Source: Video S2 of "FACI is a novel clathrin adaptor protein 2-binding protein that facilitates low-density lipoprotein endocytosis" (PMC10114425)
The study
The authors examine FACI, a small protein of about 115 amino acids made in liver and small intestine, asking which proteins it associates with, where it sits in cells, and which parts of its sequence matter for this.

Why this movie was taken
FACI contains two short sequences, YxxL and DxxxLI, that resemble known sorting motifs. Each was deleted in turn. Live AML12 cells (mouse hepatic line) expressing a mutant were imaged at their bottom surface by TIRF microscopy, which shows only fluorescence close to the glass. Top row: FACI lacking YxxL; bottom row: FACI lacking DxxxLI. Left column: mEmerald-tagged FACI mutant (green). Middle: mCherry-AP2M1 (magenta), a subunit of the clathrin adaptor complex AP2. Right: merge. No unmutated FACI is shown. The methods give a 2 s interval between images; the clock printed at bottom left reads 0 s in the first frame and 46 s in the last usable one. Scale bar 10 µm.

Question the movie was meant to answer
How is each FACI mutant distributed at the bottom surface of the cell over time, and how does its distribution compare with that of AP2M1?

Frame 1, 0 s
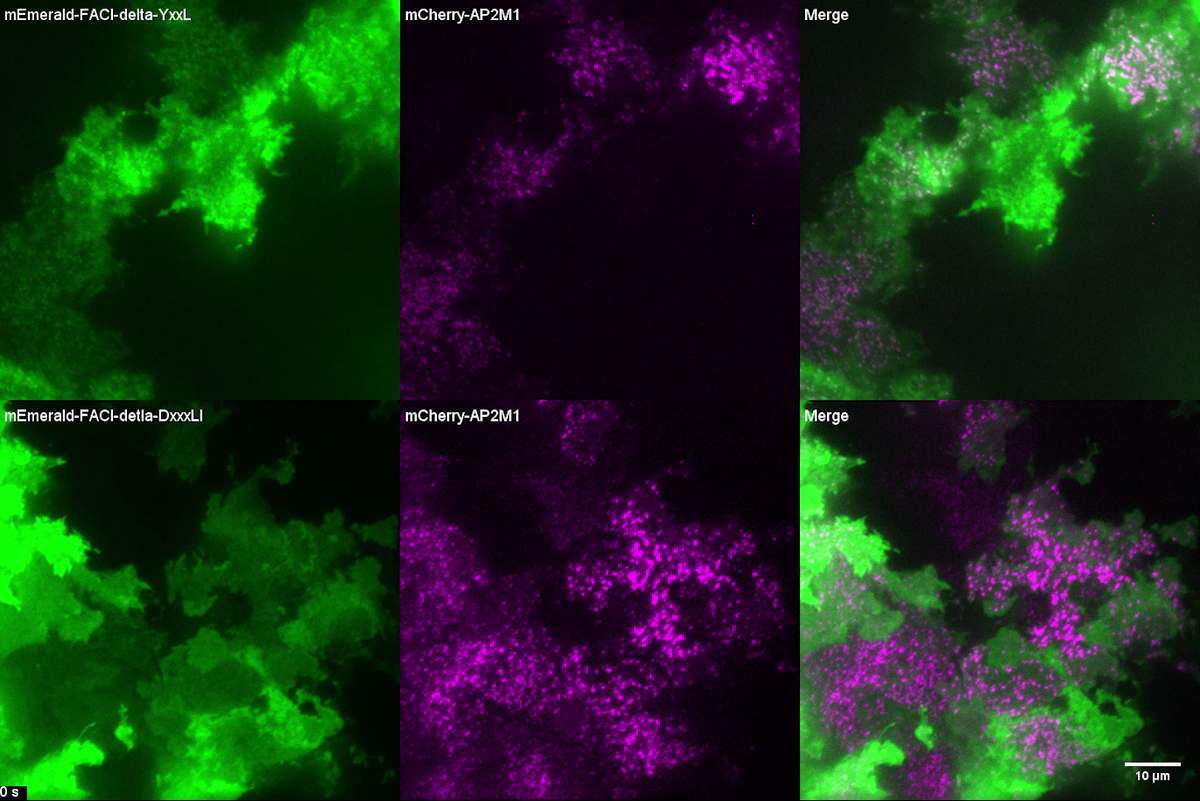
These hepatocyte-derived cells are pressed against the glass, and AP2 is gathered at many sites on their lower membrane. In other cells, AP2 binds the lipid PI(4,5)P2, recruits clathrin and captures cargo. Its μ2 subunit, AP2M1, reads YxxΦ signals (Φ is a bulky hydrophobic residue), while its α–σ2 part reads [D/E]xxxL[L/I] signals. A coated pit typically forms and leaves within about a minute or two. Deleting each FACI motif therefore tests which one, if either, FACI needs to join AP2 sites.

At the start, AP2M1 forms dense puncta in both rows, so AP2 still assembles with either mutant present. The two mutants differ. FACI lacking YxxL covers the membrane but is also grainy, with fine spots, and in several cells the merge turns pale where AP2M1 is punctate, suggesting shared sites. FACI lacking DxxxLI spreads almost evenly to the ragged cell margins, and most AP2M1 puncta stand out without matching FACI spots. It still reaches the membrane, so DxxxLI is probably needed for clustering rather than delivery. Expression varies greatly between cells, and the brightest could hide puncta, but the dimmer DxxxLI-mutant cells are smooth too. One frame cannot show turnover, and unmutated FACI is absent for comparison.

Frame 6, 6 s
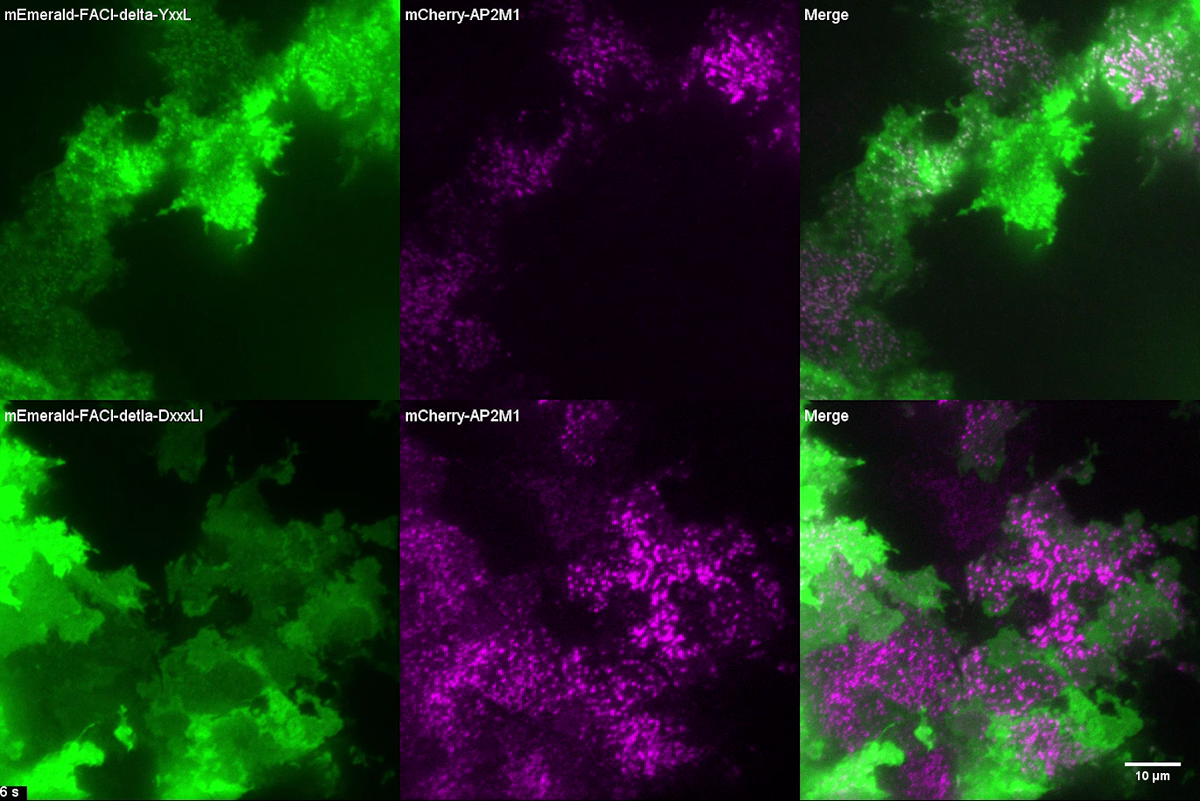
Over these 6 s AP2 sites largely stay where they were, as expected for an interval much shorter than a typical pit's lifetime. AP2M1 puncta keep nearly the same pattern in both rows, and I see no clear site appear or leave.

FACI lacking YxxL keeps its fine spots, and the pale spots in the merge persist, for example in the cell bordering the small round gap. A freely diffusing membrane protein would usually even out from a micrometre-sized patch within seconds, so lasting spots suggest that AP2 sites retain this mutant, or keep recapturing it, probably through the intact DxxxLI. FACI lacking DxxxLI remains smooth around persistent AP2M1 puncta, so its even spread is not a momentary state.

One caution on the earlier note: a pale merge alone is weak evidence, because AP2M1 over evenly spread FACI also looks pale; the graininess in the FACI channel itself matters more.

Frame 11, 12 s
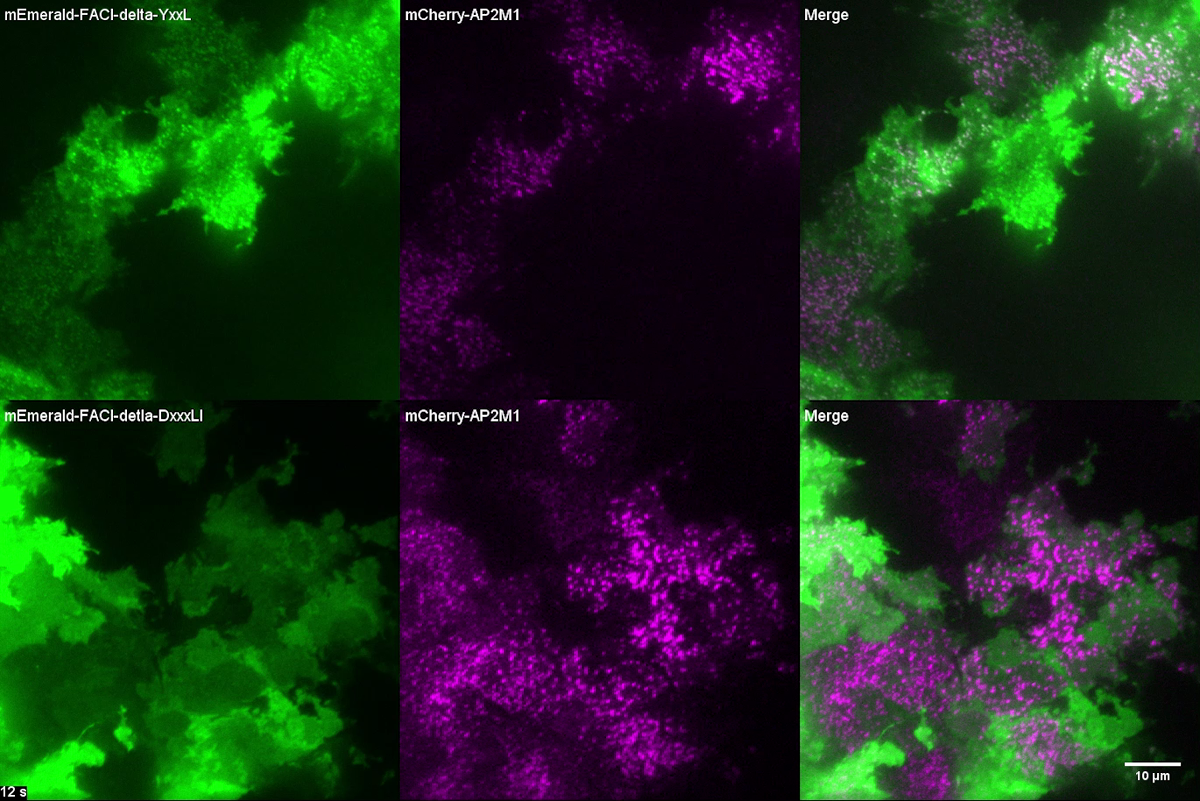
AP2 sites keep holding their places: through 12 s, AP2M1 puncta in both rows largely retain their arrangement, and about nine in ten of the starting sites are still present. A few AP2M1 spots weaken or strengthen, but I can follow no complete arrival or departure. Overall AP2M1 brightness is steady, so neither bleaching nor a general loss of AP2 is visible.

The FACI contrast also holds. FACI lacking YxxL stays grainy, with lasting bright spots around the small gap and in the dimmer neighbouring cells, which still fits retention or recapture at AP2 sites. On the strip of membrane beside the gap, one FACI spot grows clearer over a weak AP2M1 spot. FACI lacking DxxxLI stays broadly smooth even in the cell with the most crowded AP2M1 clusters, so abundant AP2 on the same membrane does not visibly gather this mutant. Its intact YxxL therefore seems insufficient for visible clustering here.

Large, irregular AP2M1 clusters occur in one crowded lower-row cell and also in the AP2M1-bright upper-row cell. They could be crowded pits or flat clathrin lattices, which in other cells can be long-lived [PMC5511353]. Twelve seconds cannot separate them, and AP2M1 overexpression could contribute.

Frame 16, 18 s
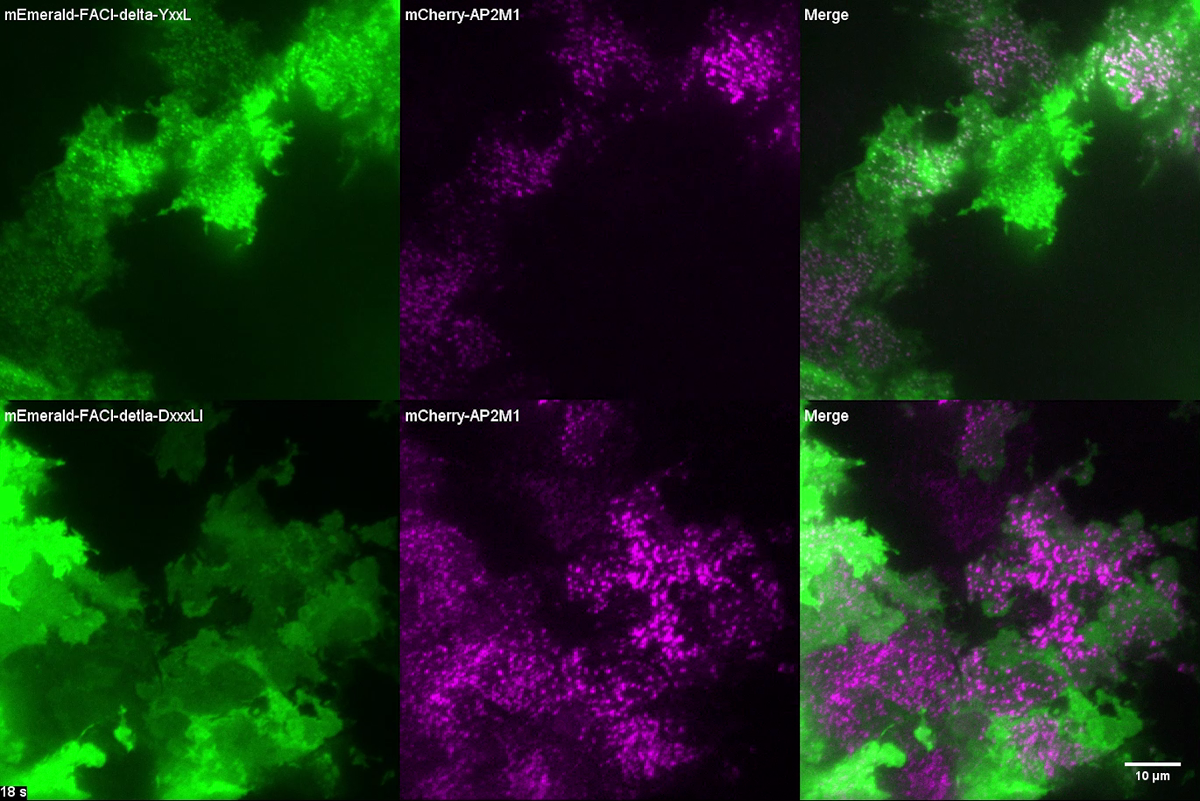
Most AP2 sites still hold their places at 18 s, including the crowded clusters in the lower row, but single sites have begun to turn over. In a short row of three AP2M1 puncta just below the crowded cell, the middle one fades to less than half its contrast between 12 and 18 s while its neighbours stay. The smooth FACI lacking DxxxLI around it does not change. Loss of one punctum could mean that a pit was internalized or that a coat fell apart; AP2M1 alone cannot tell.

The cells express the two proteins unevenly, which offers an internal check. In the upper row, the bright central cell carries plenty of FACI lacking YxxL but almost no visible mCherry-AP2M1, so FACI fluorescence does not leak into the AP2M1 channel. Crowded AP2M1 in the lower row likewise gives no matching FACI pattern. Spots shared by the two proteins are therefore probably real. The central cell itself says little about clustering: parts are too bright to read, and the mottling elsewhere is no stronger than in lower-row cells that look smooth. The better support remains the lasting FACI spots that sit on AP2M1 puncta in neighbouring cells.

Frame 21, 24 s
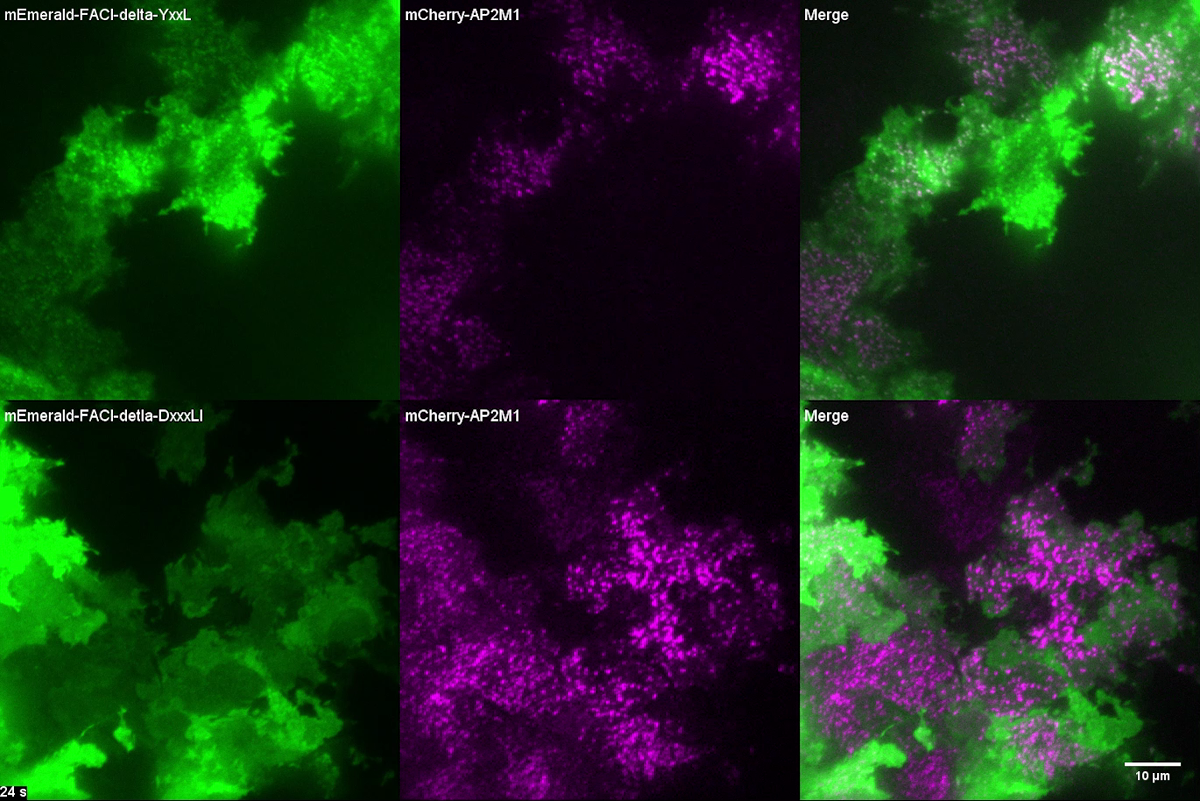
AP2 sites turn over slowly around a mostly stable pattern. At 24 s more than four-fifths of the starting sites are still present in either row, and the crowded lower-row cell keeps the same short curved and clumped AP2M1 clusters. Yet the middle punctum of the row of three below that cell is now gone. In the upper row a new, faint AP2M1 spot has formed on a thin lobe at the edge of the cell bordering the gap, and FACI lacking YxxL forms a spot at the same place. This mutant therefore seems to join an AP2 site as the site assembles, which a fixed fold in the membrane would not readily explain.

If most sites were pits lasting about a minute, more should have turned over since the start. Their persistence leans slightly toward longer-lived pits or flat lattices, but crowding could hide the exchange of individual sites.

FACI lacking DxxxLI stays broadly smooth, and a few brighter specks do not reproduce the dense AP2M1 pattern around them. The very bright lower-row cell shows why the merge can mislead: AP2M1 puncta look pale there too, although its FACI is too bright to show whether it gathers at them. The dimmer cells remain the fair comparison.

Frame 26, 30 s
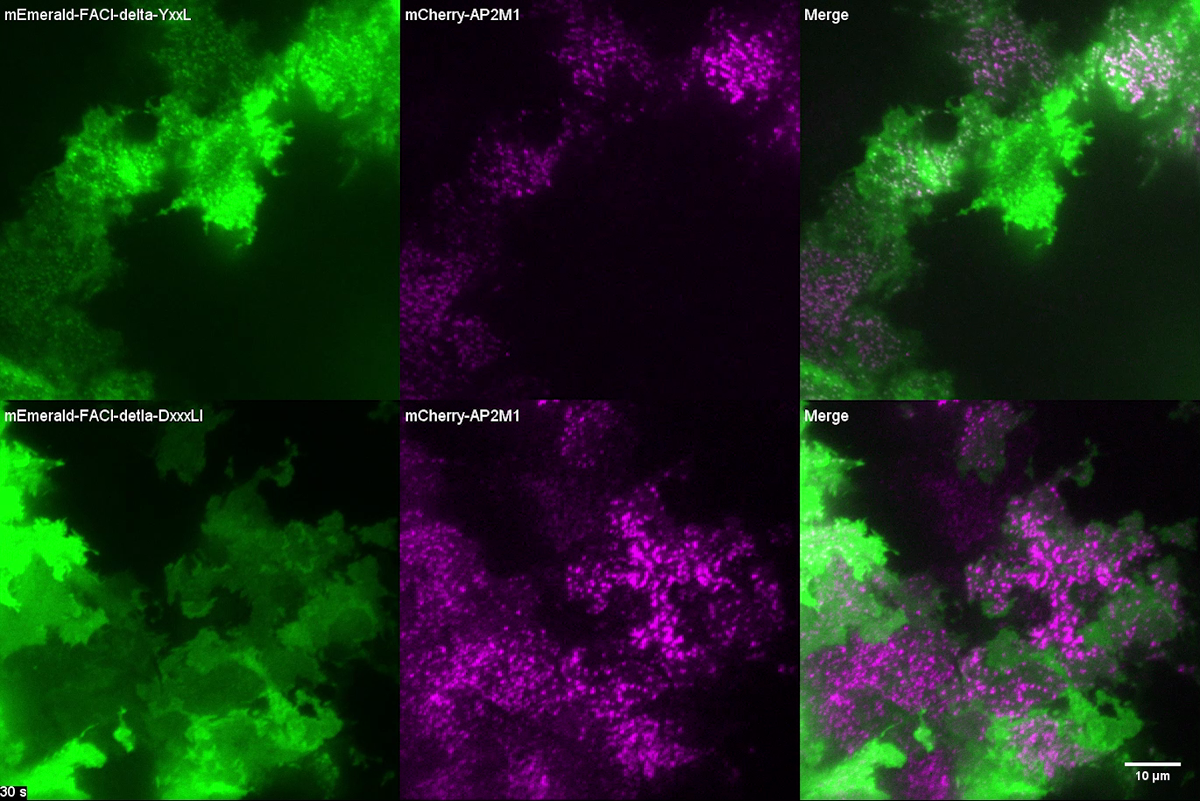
AP2 sites continue to exchange slowly while the cell margins barely move, so the membrane is a fairly steady background for comparing the mutants. The curved and clumped AP2M1 clusters largely keep their outlines over these 6 s, which still fits long-lived pits or flat lattices in the crowded cell.

One exchange tests the lower-row mutant directly. At the edge of a dim lower-row cell, an AP2M1 punctum that was weak at 24 s is nearly twice as strong by 30 s, and FACI lacking DxxxLI shows no matching spot. In the brightest lower-row cell another AP2M1 spot vanishes, and its FACI dims slightly with it; FACI is too bright and uneven there to tell release from a shift of the membrane.

FACI lacking DxxxLI continues to spread without regard to AP2. In a small, dimmer lower-row cell, AP2M1 puncta are sparse at one margin, yet the mutant fills that margin too. Its even coverage is what a membrane protein not visibly enriched at AP2 sites would show, although weak or brief binding could escape notice. FACI lacking YxxL keeps its grain, so the difference between the mutants has not narrowed.

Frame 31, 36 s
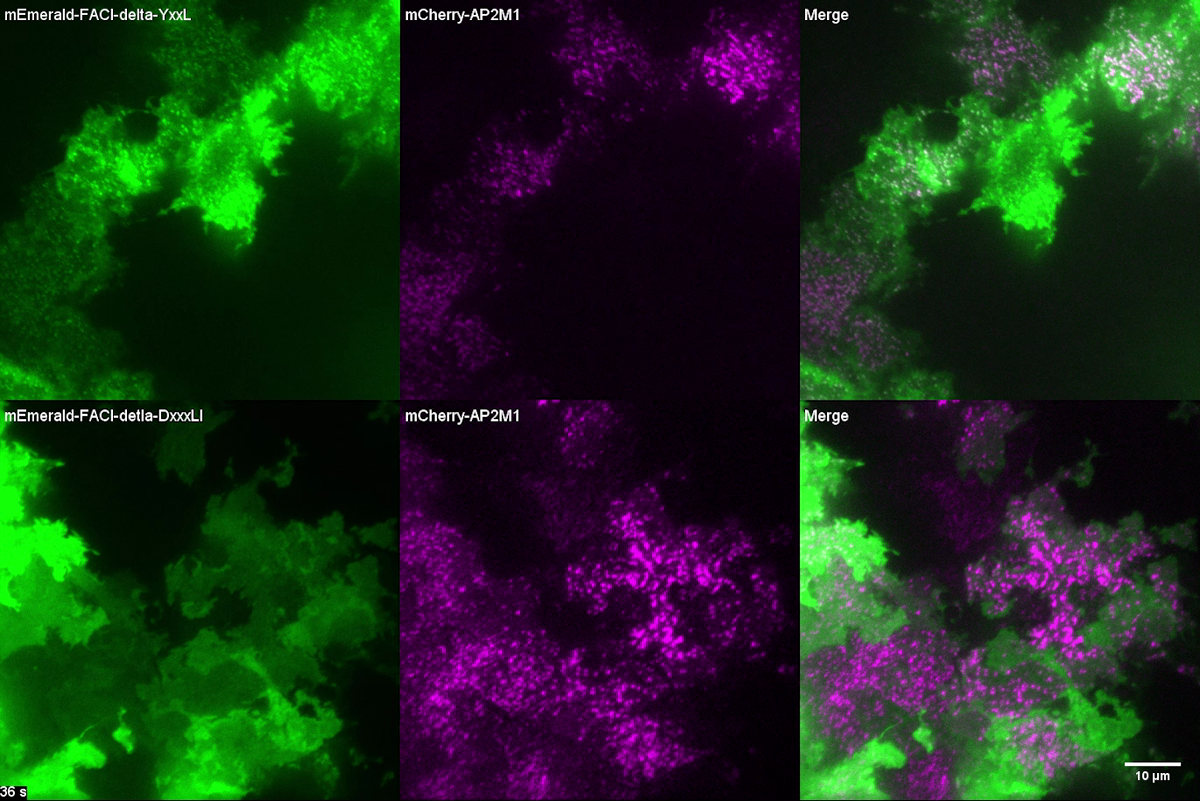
AP2 sites exchange in both rows, and only FACI lacking YxxL changes with them. On the strip of membrane beside the small gap, where one FACI and AP2M1 spot had faded or shifted, two neighbouring AP2M1 spots now stand with FACI lacking YxxL in both. On the thin lobe of the cell bordering the gap, the mutant's spot has also brightened over its weak AP2M1 punctum. In the lower row, a prominent AP2M1 punctum at one end of the crowded cell loses a good part of its contrast between 30 and 36 s, while FACI lacking DxxxLI around it stays smooth. Whether that AP2 was internalized or simply disassembled cannot be told.

Most of the pattern lasts: roughly four-fifths of the starting sites are still present, including the curved clumps in the crowded cell. In upper-row cells with weak mCherry-AP2M1, the fine FACI spots still tend to sit on AP2M1 puncta, so clustering does not need strong AP2M1 overexpression.

The lasting sites do not show that the same FACI molecules stay in them. FACI could bind and leave quickly while each site keeps a constant amount; bleaching a site and timing its recovery would test this.

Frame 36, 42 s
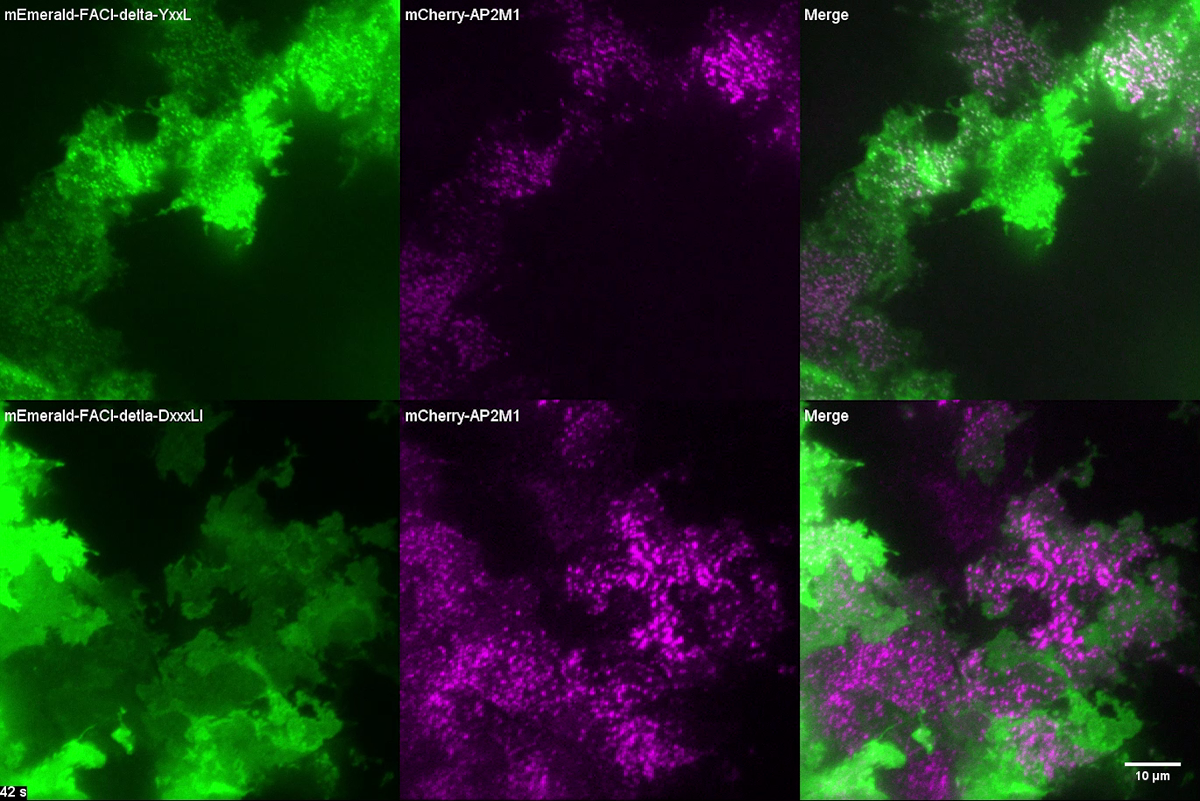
AP2 sites remain mostly fixed through 42 s, and neither FACI mutant broadly redistributes. The curved and clumped AP2M1 clusters in the crowded lower-row cell keep their outlines, while the fading punctum at its end has dropped to about a third of its starting contrast. The upper-row AP2M1 image is slightly brighter, but bare glass brightens as well, so this does not show AP2 gathering on the membrane.

FACI lacking YxxL keeps its fine spots, including those formed with new AP2M1 sites around the gap, whereas FACI lacking DxxxLI stays smooth around prominent AP2M1 puncta in dimmer cells. The lower-row cells generally show more mCherry-AP2M1, so a shortage of AP2 sites is an unlikely reason for this mutant's failure to cluster visibly. AP2 also remains assembled there, suggesting that its sites do not depend on tagged FACI being concentrated in them.

DxxxLI probably engages the α–σ2 part of AP2, but the movie does not show binding directly. The deletion could also alter FACI's folding or spacing from the membrane; point mutations and binding assays would help distinguish these.

